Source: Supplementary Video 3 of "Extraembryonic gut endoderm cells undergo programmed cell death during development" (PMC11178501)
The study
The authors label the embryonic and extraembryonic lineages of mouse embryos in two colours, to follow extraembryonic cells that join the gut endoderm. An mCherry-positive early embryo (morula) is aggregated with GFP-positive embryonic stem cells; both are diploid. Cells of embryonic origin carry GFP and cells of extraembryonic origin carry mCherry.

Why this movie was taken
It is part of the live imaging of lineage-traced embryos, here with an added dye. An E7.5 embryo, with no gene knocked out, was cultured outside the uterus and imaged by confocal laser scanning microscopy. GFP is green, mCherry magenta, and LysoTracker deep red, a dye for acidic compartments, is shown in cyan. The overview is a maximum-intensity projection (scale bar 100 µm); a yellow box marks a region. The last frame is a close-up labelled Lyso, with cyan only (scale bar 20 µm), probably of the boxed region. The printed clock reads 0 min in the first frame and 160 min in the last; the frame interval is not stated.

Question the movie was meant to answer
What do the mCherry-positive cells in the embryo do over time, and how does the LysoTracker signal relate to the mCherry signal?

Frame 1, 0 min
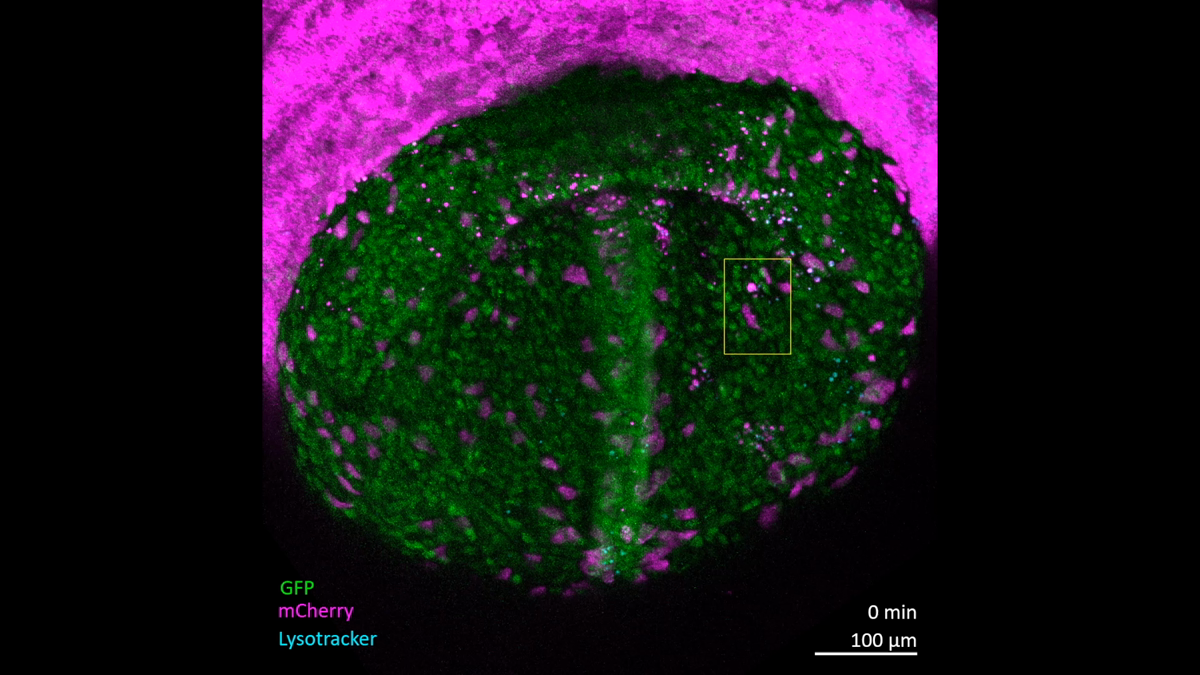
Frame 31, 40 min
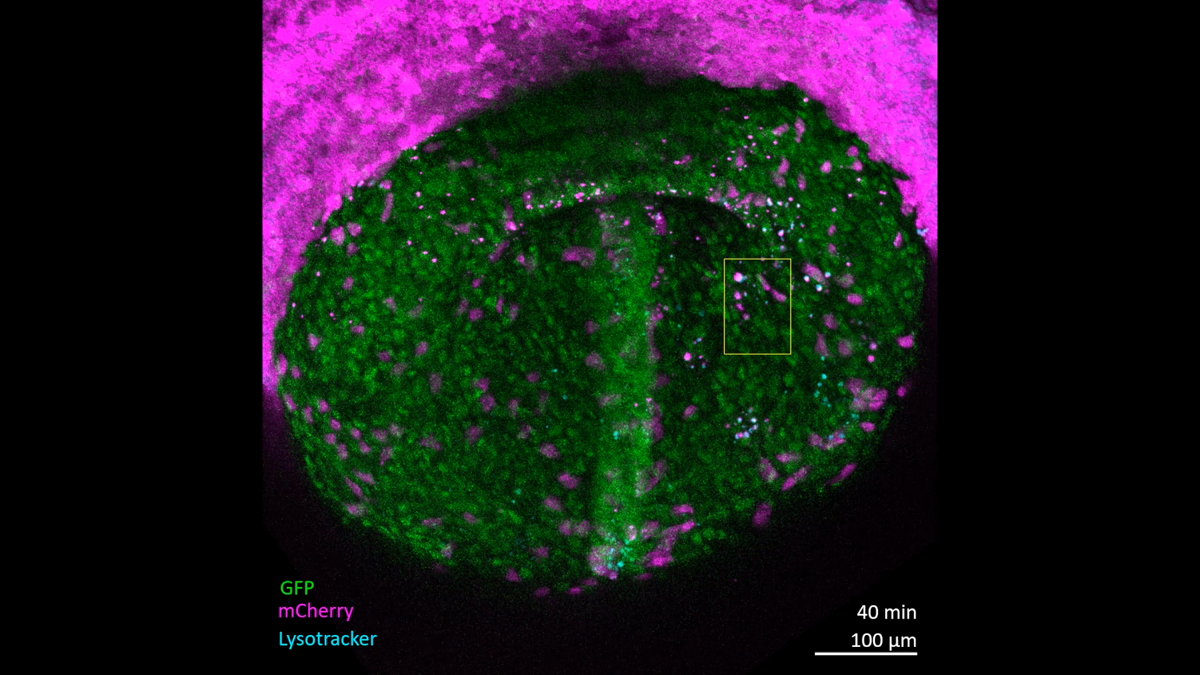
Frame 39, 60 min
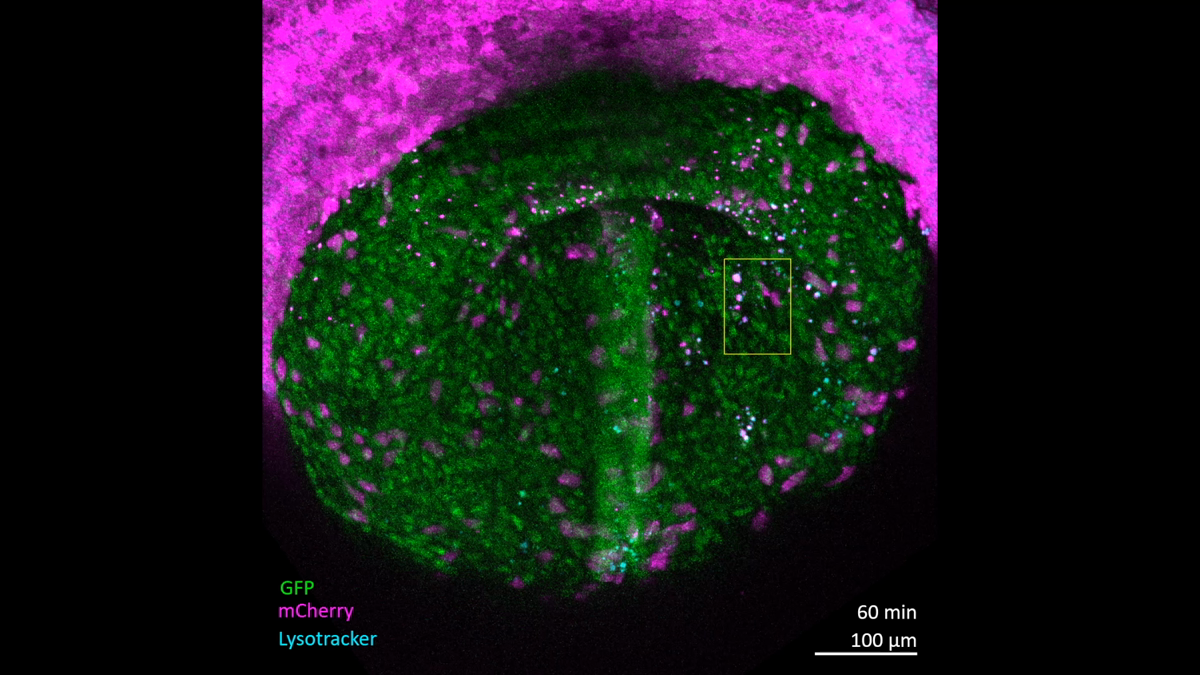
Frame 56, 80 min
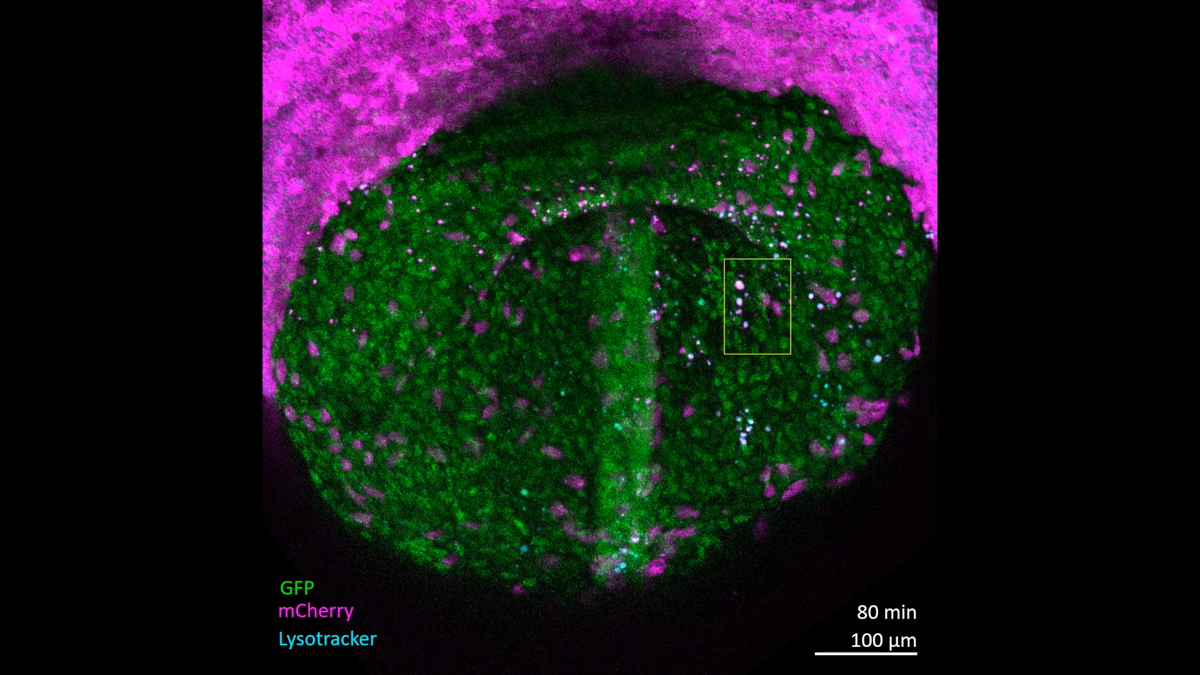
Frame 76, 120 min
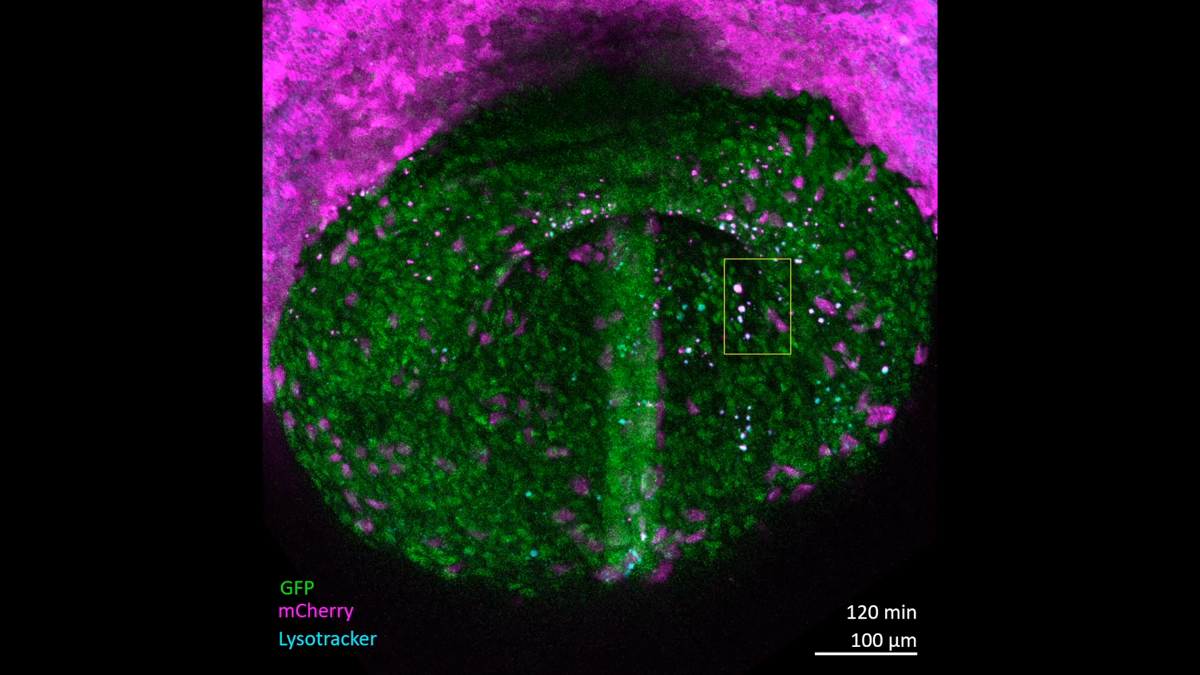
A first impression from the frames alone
Compact mCherry specks on one flank stay without LysoTracker for about 140 min. Seen: several bright, round, sometimes paired mCherry specks on this flank persist from 0 to 140 min without clear LysoTracker, whereas the pieces in the box acidify within about 20-80 min of breaking up. LysoTracker-positive specks do appear on the same side, near the midline, at the extraembryonic border and along the arch, so a complete lack of dye access is unlikely. Inference: these may be debris that is not engulfed, phagosomes arrested before acidification, compartments that are no longer acidic, or vesicles of living cells. This would be a second class of extraembryonic remnant.

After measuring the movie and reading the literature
Unstained remnants lie where dye is scarce
In one mouse embryo, small remnants of dying extraembryonic cells on one flank show no clear acid-dye signal for 160 minutes, but the tissue around them is also poorly stained and the matching zone on the other side looks alike, so uneven staining is the likeliest, though unproven, reason.

The test that would decide this, even dye loading with depth-resolved stacks and an engulfment marker, cannot be run on this movie, and the nearest substitute came out partly against my preferred reading.

Extraembryonic cells that join the mouse gut endoderm die and leave mCherry foci. The source paper reports that foci become LysoTracker-positive and follows one boxed region. The first reader saw specks on the opposite flank that do not.

Those specks are real. In nine time points, 21-25 compact specks sit on the left anterior-proximal flank; only 2 of 24, at 60 min, ever pass the LysoTracker threshold, and 0 of 17 long tracks do. On the right mid flank 14 of 23 long tracks do. Matched for brightness and size, unsaturated specks score 0/41 against 43/73. Weak staining could still be missed: added signal of amplitude 40 was found in only 7 of 19 specks.

A second class of remnant is not established. Specks in the corresponding right anterior zone are also mostly negative: 0/41 from 60 to 140 min, though 1-2 per time point were positive at 0-40 min, near the mid-flank border. Host tissue in both patches has few cyan puncta, at most 2.7 per 100x100 um against 4 to 11 on the right mid flank. Extraembryonic tissue matched for brightness rises to +25.8 at the right edge but only to -4.3 on the left and -6.1 at top right. Left-distal tissue starts nearly empty and ends full (all). I infer uneven dye delivery or detection, about 48%; the cause was not tested.

Against this: once local host cyan and brightness are included, lying in the left patch still predicts negativity at 3 of 3 times tested. Around individual left specks host cyan at 100 and 120 min was close to the right-mid value, and outside the left patch 7-13 specks per time point are positive in nearly cyan-free surroundings. Some left-arch specks stain. Some remnants may therefore truly be unengulfed or not yet acidic. That would be ordinary: in cultured non-professional phagocytes, apoptotic-cell-model phagosomes acidify slowly (PMC3485219).

Videos 1 and 2 lack the dye; foci persist clearly in Video 2 (21 of 71). Extended Data Fig. 4b already displays the magenta-only foci without following or counting them, and a reviewer's request for efferocytosis counts got no numbers. Everything about LysoTracker here rests on one embryo, one projection and an 8-bit display.

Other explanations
(a) Debris not engulfed, or phagosomes not yet acidified; about 25%. FOR: left-patch membership adds beyond host cyan at 3 of 3 times tested; 14 tracks persist nine time points; on the right mid flank some negatives lie within 20 um of positives (7 of 12 at 0 min, 5 of 9 at 80 min), so speck-to-speck differences exist. AGAINST: 0 negatives in the left patch have a positive neighbour, as a regional cause predicts; no engulfment marker in the movie.
(b) Regionally low acidic activity of anterior-lateral host endoderm on both sides; about 15%. FOR: both anterior patches behave alike, with few host puncta. AGAINST: nearby extraembryonic tissue is weak as well, though it should be vesicle-rich (inference; PMC6629654 opening).
(c) Old phagolysosomes no longer acidic; about 5%. Specks exist at 0 min, so age is unknown; 0 of 17 left tracks shows a positive phase.
(d) Vesicles or processes of living mCherry cells; about 5%. AGAINST: similar foci lie inside GFP cells in the paper's light-sheet image (two marked foci); these specks were not tested.
(e) Display masking of weak stain by bright mCherry; about 2% alone. Matched unsaturated specks still differ, 0/41 v 43/73, but it limits sensitivity.

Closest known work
PMC11178501 (source; opened, passages): same foci and dye, reports acidification; persistent negatives and their regional pattern not found there. PMC3485219 (opened, passages): nearest opened outside paper. In smooth-muscle non-professional phagocytes, phagosomes with an apoptotic-cell model acidify more slowly than IgG-particle phagosomes; LysoTracker-negative phagosomes are pictured and the difference attenuates with time. Same: delayed acidification is normal. Differs: cell culture, aged red cells, known uptake time. Left as new: only the in-embryo regional pattern of negatives over 160 min, confounded by staining. Not opened, search openings only: PMC9184625 (Trpm7-targeted macrophages fail to fully acidify cargo); PMC7612538 (heterogeneous engulfment in Drosophila embryos); PMC6629654 (visceral endoderm vacuoles/lysosomes).

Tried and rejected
Repeated frames: removed. Saturation, brightness or size as sole cause: rejected for bright stain; weak stain undetectable. GFP bleed: negligible. Extraembryonic asymmetry as a brightness-selection effect: rejected, it holds in matched bins. A strict left-right rule: rejected. Local host cyan as full cause: rejected, left-patch membership adds to it. Intact cells as a dye gauge: uninformative, only weakly different (left patch -6.8, n=7; right mid -0.4, n=17 at 160 min). Absence in Videos 1 and 2: not testable. Depth shadowing: not testable in a projection.

